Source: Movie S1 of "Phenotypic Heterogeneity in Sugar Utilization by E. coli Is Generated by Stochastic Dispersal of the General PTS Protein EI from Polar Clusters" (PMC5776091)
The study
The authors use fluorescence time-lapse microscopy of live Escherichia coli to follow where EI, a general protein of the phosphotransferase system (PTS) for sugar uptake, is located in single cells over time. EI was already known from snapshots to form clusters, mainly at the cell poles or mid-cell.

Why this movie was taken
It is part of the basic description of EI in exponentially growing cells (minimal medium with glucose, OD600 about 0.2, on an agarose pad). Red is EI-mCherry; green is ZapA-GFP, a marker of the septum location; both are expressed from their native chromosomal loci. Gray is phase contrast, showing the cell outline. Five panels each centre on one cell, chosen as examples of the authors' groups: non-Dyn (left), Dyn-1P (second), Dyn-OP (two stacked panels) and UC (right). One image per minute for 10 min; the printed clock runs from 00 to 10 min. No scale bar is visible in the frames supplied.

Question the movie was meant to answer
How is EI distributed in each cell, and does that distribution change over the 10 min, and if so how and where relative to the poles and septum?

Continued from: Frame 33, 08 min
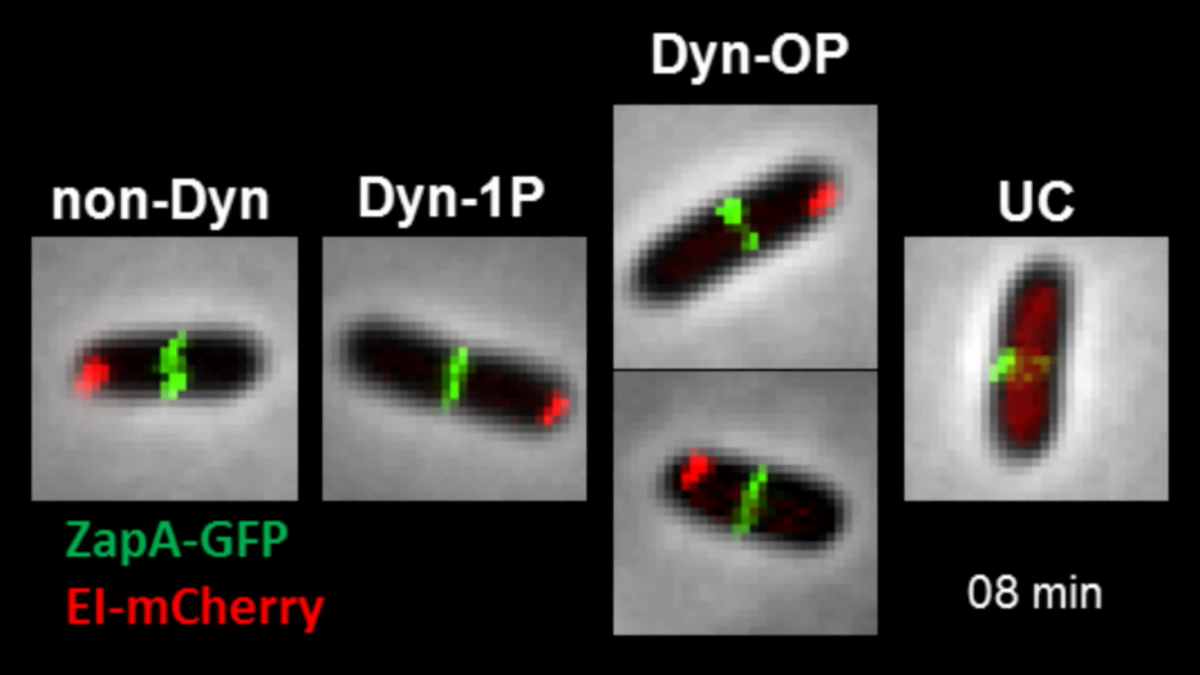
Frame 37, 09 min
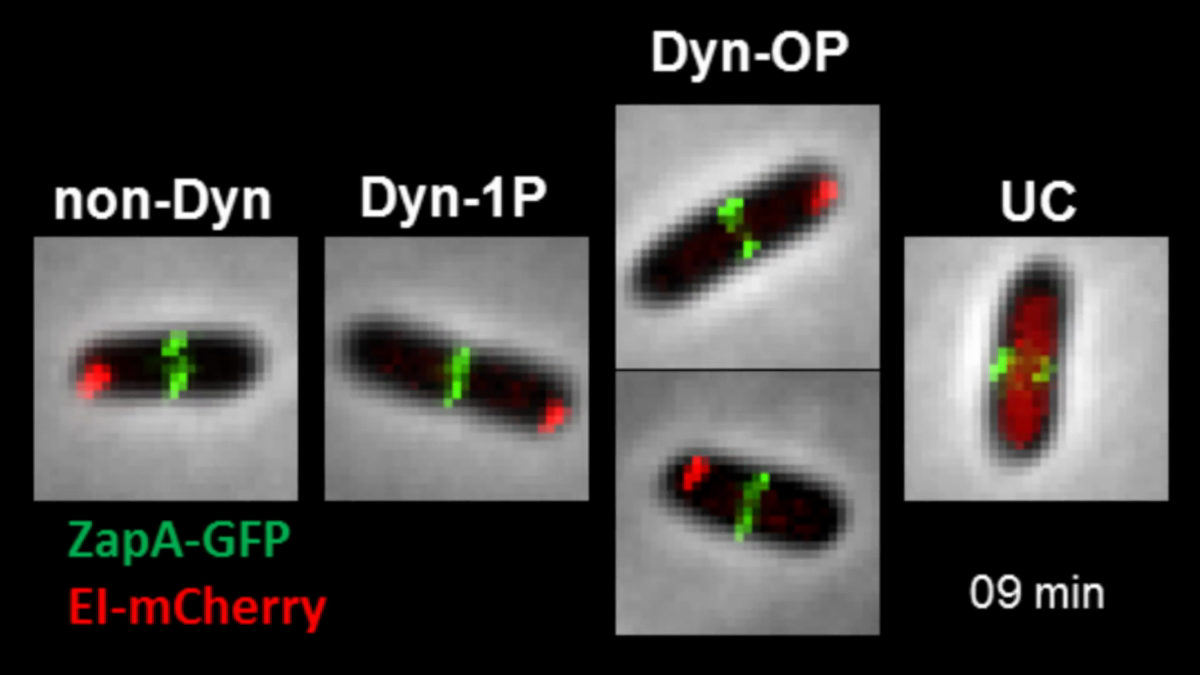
EI is resting at a pole in all four clustered cells, and none of the clusters changes halves this minute. In the upper Dyn-OP cell, EI stays compact at the tip it returned to at 08 min, so the cap has held it again after the brief septal visit. The lower Dyn-OP cluster stays on its polar shoulder, only slightly narrower. In this frame alone, these mobile clusters would look much like the non-Dyn one, which shows how snapshots can record mainly polar EI yet miss its movement between stops.

The Dyn-1P cluster lies at the outer edge of its cap, across from where it sat at 07 min, still within one pole. The non-Dyn cluster changes shape slightly too, so confined and static clusters may differ only in degree.

EI in the UC cell is brighter in both halves than a minute ago but forms no focus. This only restores its 07 min level, so focus or display scaling explains it better than new synthesis. ZapA there marks both walls again, supporting a persistent ring.

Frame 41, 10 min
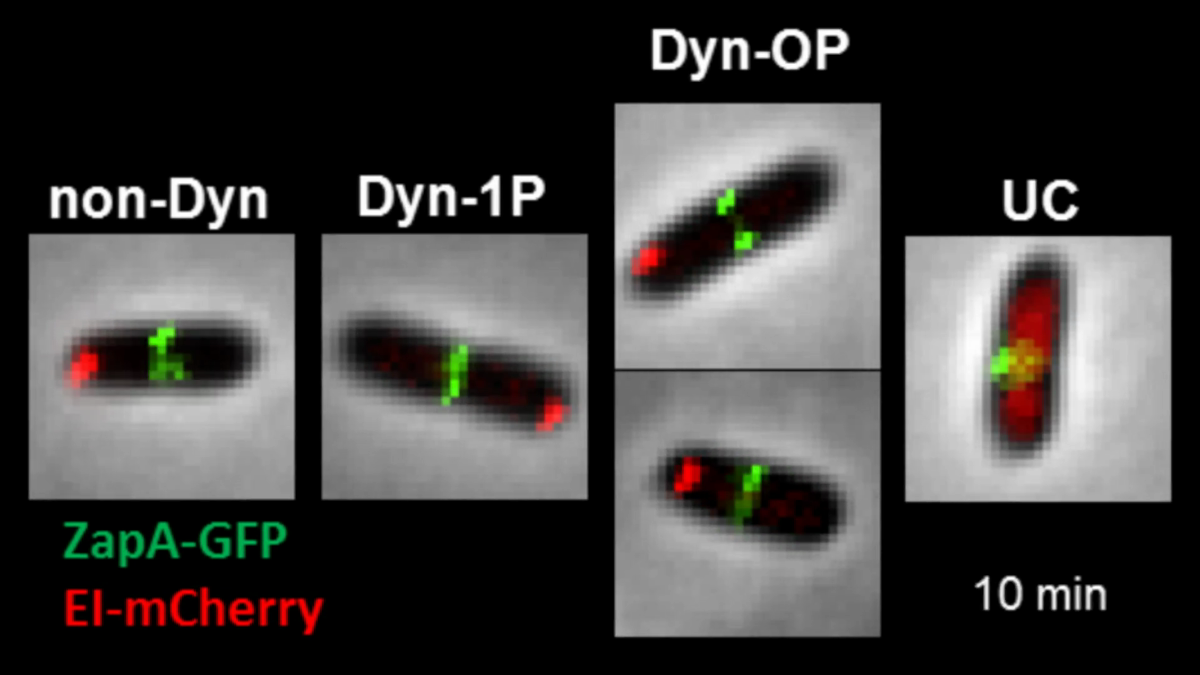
EI in the upper Dyn-OP cell has crossed from one pole to the other within a minute, returning to the pole where it started. One compact cluster now sits at that cap and none remains at the other, a little over 80% of the cell length away. The septal plane is therefore still open to EI in both directions, with ZapA on opposite walls and no visible constriction. Over 10 minutes the stays at each site were unequal and one departure turned back at the septum, so irregular hopping between favourable poles fits better than a timed oscillation. No intermediate was caught, so one travelling assembly and dispersal with regrouping through the faint cytoplasmic pool both remain possible.

EI in the lower Dyn-OP cell shifts slightly within its cap, never having been seen beyond the ring. Non-Dyn EI stays polar, and its cluster has faded by about 45% since 00 min without spreading, most simply through bleaching. The Dyn-1P panel repeats its 09 min image, so its EI cannot be judged this minute. UC EI ends dispersed as it began, slightly stronger in one half, so a ZapA ring alone does not gather EI into a cluster.

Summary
EI starts the phosphate relay that powers PTS sugar uptake, and in four of these five cells it gathers into one main cluster. That cluster can last for minutes at a pole yet still move. In the upper Dyn-OP cell, EI leaves its starting pole, appears beyond the ZapA ring at 02 min and reaches the opposite pole at 03. It visits the septum at 07, returns to that pole at 08 and is back at its starting pole at 10. In the lower Dyn-OP cell, EI goes from the polar region to the septum at 01, stays nearby through 03, and returns to its pole by 05–06. Dyn-1P EI shifts within one cap, non-Dyn EI stays polar while fading by about 45%, probably through bleaching, and UC EI stays dispersed. ZapA marks mid-cell throughout, with at most a shallow waist in the Dyn-1P cell, so EI can still pass in the cell where it crosses. The uneven stays and reversals fit wandering between favourable poles, but a single assembly would have to diffuse far faster than known protein aggregates in E. coli (PMC3636022), so dispersal and regrouping through the faint cytoplasmic pool remains a serious alternative.

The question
EI is clustered at or near one pole in four cells at 00 min and dispersed in the UC cell. Its distribution changes in some cells only. The upper Dyn-OP cluster crosses the septal plane both ways (00, 02, 03 and 10 min), with a septal visit at 07. The lower one travels between its pole and the septum (00, 01, 03, 05 and 06) but is never seen beyond the ring. Dyn-1P EI moves within one cap (00, 01, 04, 07), non-Dyn EI barely moves, and UC EI never forms a focus. The Dyn-1P record is shorter than it looks, because its 08 and 10 min images repeat those of 05 and 09. The movie answers where and whether clearly for these chosen cells, but how only partly: one-minute sampling misses the routes, and five examples give no frequencies.

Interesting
First, each clustered cell shows only one dominant focus, even after a long move. EI may collect in one assembly that limits the growth of others. I am confident of the pattern, unsure of the cause. Subsecond imaging with photoconversion of the cluster would distinguish travel from regrouping.

Second, clusters at a pole spread and tighten again. The Dyn-1P cluster nearly doubles in area at 04 min without losing signal and is compact at 05; the upper Dyn-OP cluster is broad at 03–04, compact at 05 and broad and dim at 06. EI could form a loose, reversible assembly, but a focus shift is equally plausible. Z-stacks measuring total cluster intensity would tell, with metabolic perturbations to test the link to PTS activity.

Third, the UC cell has a ZapA ring but no EI cluster, whereas a mobile cluster in another predivisional cell still crosses the ring. Clustering may thus be a switchable cell state, and one daughter could inherit the cluster. This is speculative from single cells. Following many cells through division, with total EI measured, would show whether EI level, cell age or inheritance sets the state.

